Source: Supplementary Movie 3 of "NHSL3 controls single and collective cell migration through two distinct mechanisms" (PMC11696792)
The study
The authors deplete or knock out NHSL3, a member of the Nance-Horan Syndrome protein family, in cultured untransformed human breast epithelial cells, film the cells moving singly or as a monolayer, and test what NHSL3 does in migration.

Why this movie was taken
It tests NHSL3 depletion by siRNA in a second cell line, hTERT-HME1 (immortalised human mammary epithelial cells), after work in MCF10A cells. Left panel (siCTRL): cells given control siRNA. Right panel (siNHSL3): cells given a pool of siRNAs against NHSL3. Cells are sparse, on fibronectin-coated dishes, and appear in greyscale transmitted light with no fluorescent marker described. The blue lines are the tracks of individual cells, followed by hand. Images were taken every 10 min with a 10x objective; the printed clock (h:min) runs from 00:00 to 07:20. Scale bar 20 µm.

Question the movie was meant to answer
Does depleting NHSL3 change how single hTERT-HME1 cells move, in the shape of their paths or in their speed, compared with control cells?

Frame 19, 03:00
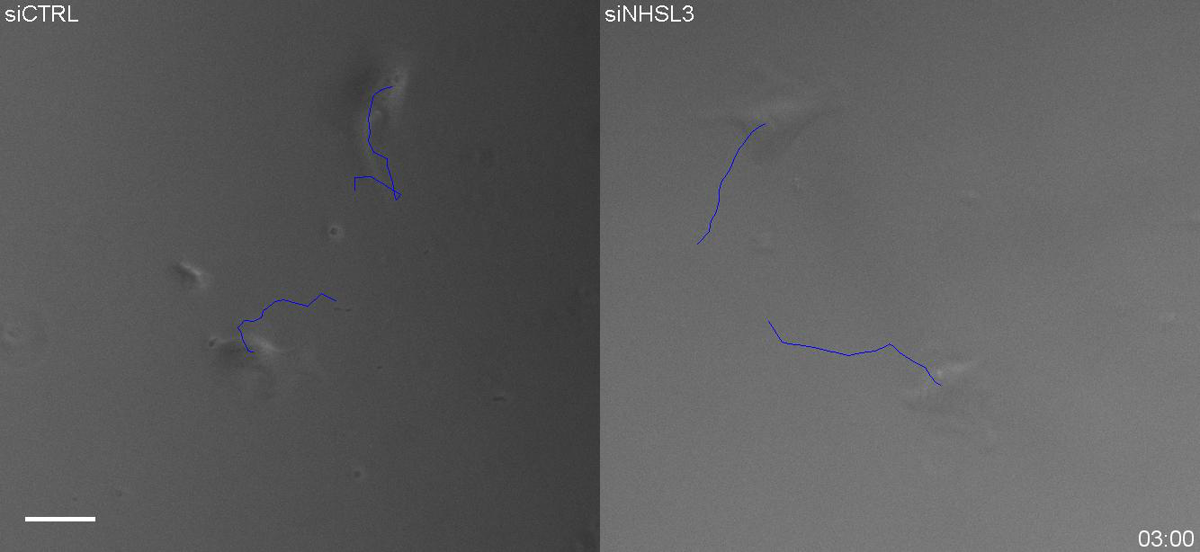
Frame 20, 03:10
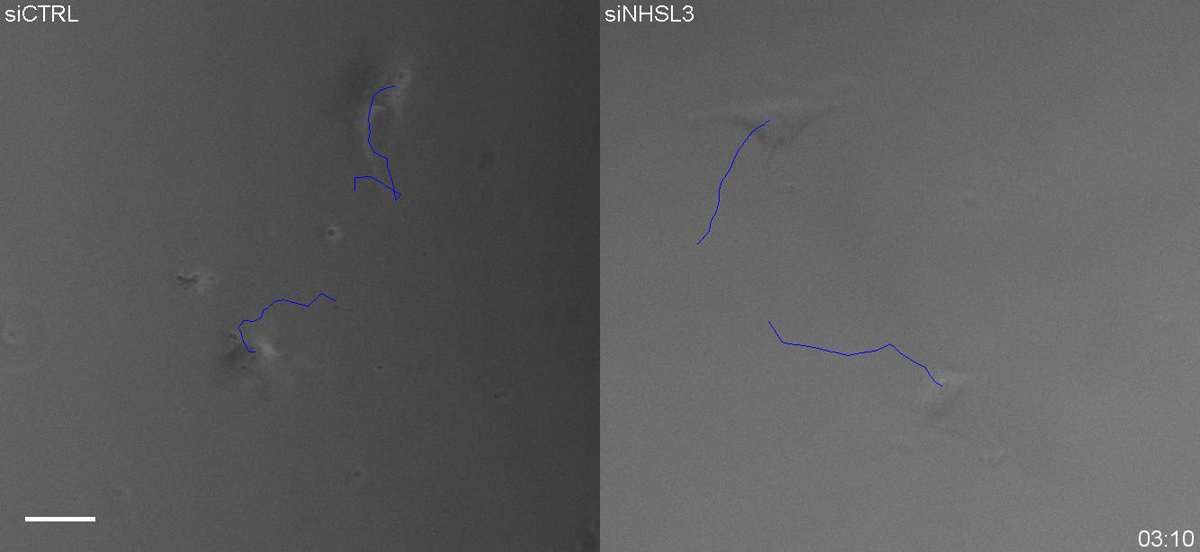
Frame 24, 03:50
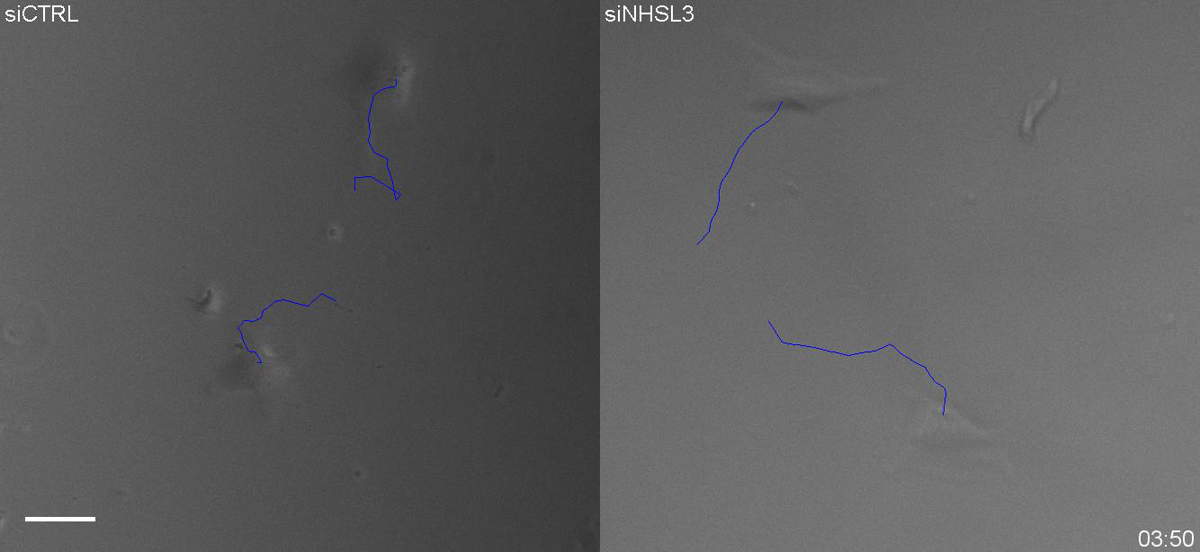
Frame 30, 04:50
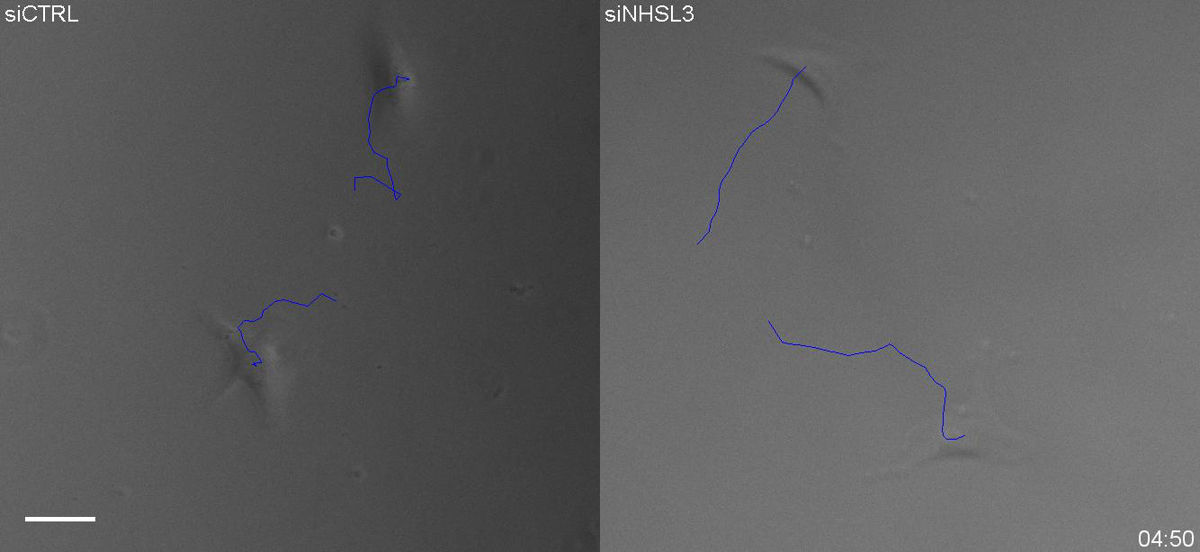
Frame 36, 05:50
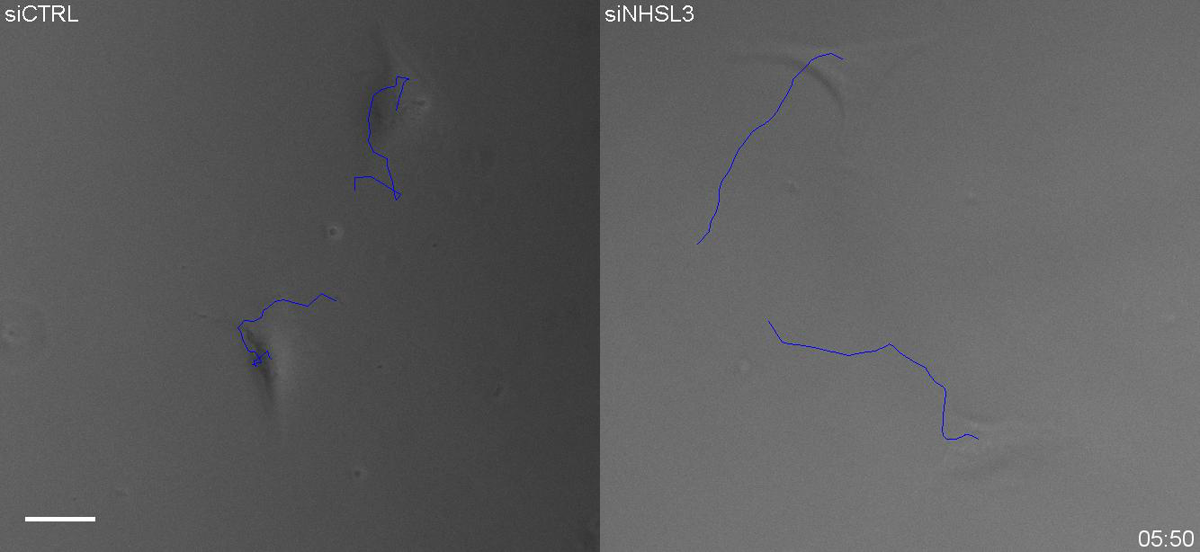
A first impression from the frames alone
The piece vanishes within one interval as a process appears on the body at the same site: possible self-refusion. Frames: at frame 26 the piece extends toward the body and a faint strand seems to span the gap. At frame 27 the piece is gone and the body has a process pointing to that place, which is longer in later frames. Inference: the piece may have rejoined by membrane fusion or reinflated through a persistent thin tether. It may also have detached and floated off while the body independently extended a process. Reincorporation of a cell's own fragment would be unusual in an epithelial cell and would mean that the division was reversible.

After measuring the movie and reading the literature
Crawling cell fragment vanishes beside its parent cell
In one control breast epithelial cell, a piece that broke off stayed separate for about two hours, crept toward its parent for the last 90 minutes and vanished within ten minutes as the parent grew a thin process to that spot; whether it was taken back or came loose cannot be told.

What the claim of self-refusion needs, transfer of cytoplasm or membrane continuity, cannot be tested here, and the one substitute, weighing material from the optical gradient, could not resolve a transfer. What follows is one event in one of two control cells.

The control-siRNA HME1 cell forms a crescent, and between 02:00 and 02:10 its upper-left arm separates from the body. The piece stays a discrete, shape-changing object for thirteen frames. It first shifts slightly away, then creeps about 14 µm in 90 minutes toward the retreating body. At 04:10 it is still bright; at 04:20 it is gone. In that same step a short, faint process appears on the body at the piece's right-hand edge, and over the next hour it lengthens through the piece's last position before withdrawing. So the first reader's description is right. The strand at 04:10 is weak: above quiet background and earlier frames, but not above a first, contaminated null, and only a few grey levels beyond the piece's own edge. No tether is visible in the preceding hour.

The main alternative is that the piece came loose and drifted off. An object lies near the cell right after the loss, but it is a single floater followed for six frames, and it coexists with the piece in the first two. A search that recovers this floater finds no equal second one, only faint spots. This argues against slow drifting but not against fast loss or lifting out of focus. In Movie 7 a small body beside an MCF10A cell vanishes in one interval without contact, so sudden loss does happen in these assays. Another Movie 7 body meets a process but stays recognisable. None of four other movies shows a clear repeat.

I put reuptake of any kind slightly under one half, with an unseen tether likelier than true fusion, and loss to the medium at well over one third. The mechanism and cause are untested.

The text passages, Fig. 1, and the supplement and review text I searched do not mention fragments; the movie serves persistence and speed only. Supplementary Fig. 1d was read by caption, not viewed. Fragments that break from poorly retracting cells and crawl for hours are known in infected endothelial cells (PMC4063953). I found no report of an epithelial cell reclaiming its own shed piece, but this event does not prove one, and it says nothing about NHSL3.

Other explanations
1. Detached and swept away, with an independent process growing along a retained adhesion track (about 38%). For: debris drifts through the field; some objects may move hundreds of px per frame (candidate jumps in frames 6, 8, 9). In Movie 7 (si_i3S+si_long) a small body is lost between frames 9 and 10 without contact, leaving a particle, and a dark object appears elsewhere in that panel in frame 10, possibly the lost body. Against: no equal new floater here in frames 27-31; loss coincides with a process at the same place. A piece lifted above the focal plane or swept out fast would escape this test.
2. Fragment lysed or collapsed and the process grew over the remains (about 12%). For: a small particle stays near the site. Against: contrast and shape held until frame 26; the particle could be a retraction remnant.
3. Passing debris that landed as the arm retracted (about 5%). Against: it appears where the arm was, has a tail to the body, and persists 13 frames.
4. Splice, focus jump or track-overlay artefact: rejected.

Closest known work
NEAREST OPENED: PMC4063953 (passages): migrating HUVECs infected with a Bartonella mutant fail to retract the rear, the thin connection breaks, and the left-behind fragment migrates for a few hours then stops. Same: a part breaks off and crawls. Different: infected endothelium, repeated fragmentation, body shrinks; no rejoining in the passages read. LEFT AS NEW: one untreated-type (control siRNA) epithelial cell, the fragment moving toward its parent and vanishing at the parent's new process; reuptake itself is unproven.
PMC3694118 (opened, passages): leukocytes pinch off or take pieces of other leukocytes with membranes resealing; discusses motile cytokineplasts. Different: leukocytes, between cells, fusion given as hypothesis.
PMC7842960 (abstract only): BepC-induced fragmentation from deficient rear detachment.
PMC10167995 and PMC7255867 (search abstracts only): regenerative axonal fusion in C. elegans, a severed part reconnecting with its own cell. Different: axons, with dedicated fusion machinery.
PMC2645504 (abstract only): model of cytofission and fragmentation.
Nine searches of titles and abstracts found no report of an epithelial cell taking back its own spontaneously shed fragment; older literature outside this collection was not searched.

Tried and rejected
Continuous tether in frames 19-25: ridge search at background level. First strand null was contaminated by cells and floaters, frame 26 not significant against it; redone on quiet patches. Material-transfer estimate: uninformative. Floater beside the cell in frame 27 as the lost piece: rejected, it coexisted with the piece in frames 25-26. Fragments in the upper control cell and the two siNHSL3 cells: none comparable in alternate frames. Movie 7 siCTRL body meeting a process in frames 27-28: looks like landed debris in frame 18 and remains a patch or projection after contact, not counted as a repeat. Movie 2 debris veil in frames 37-38 shows debris can sit beside a cell briefly.

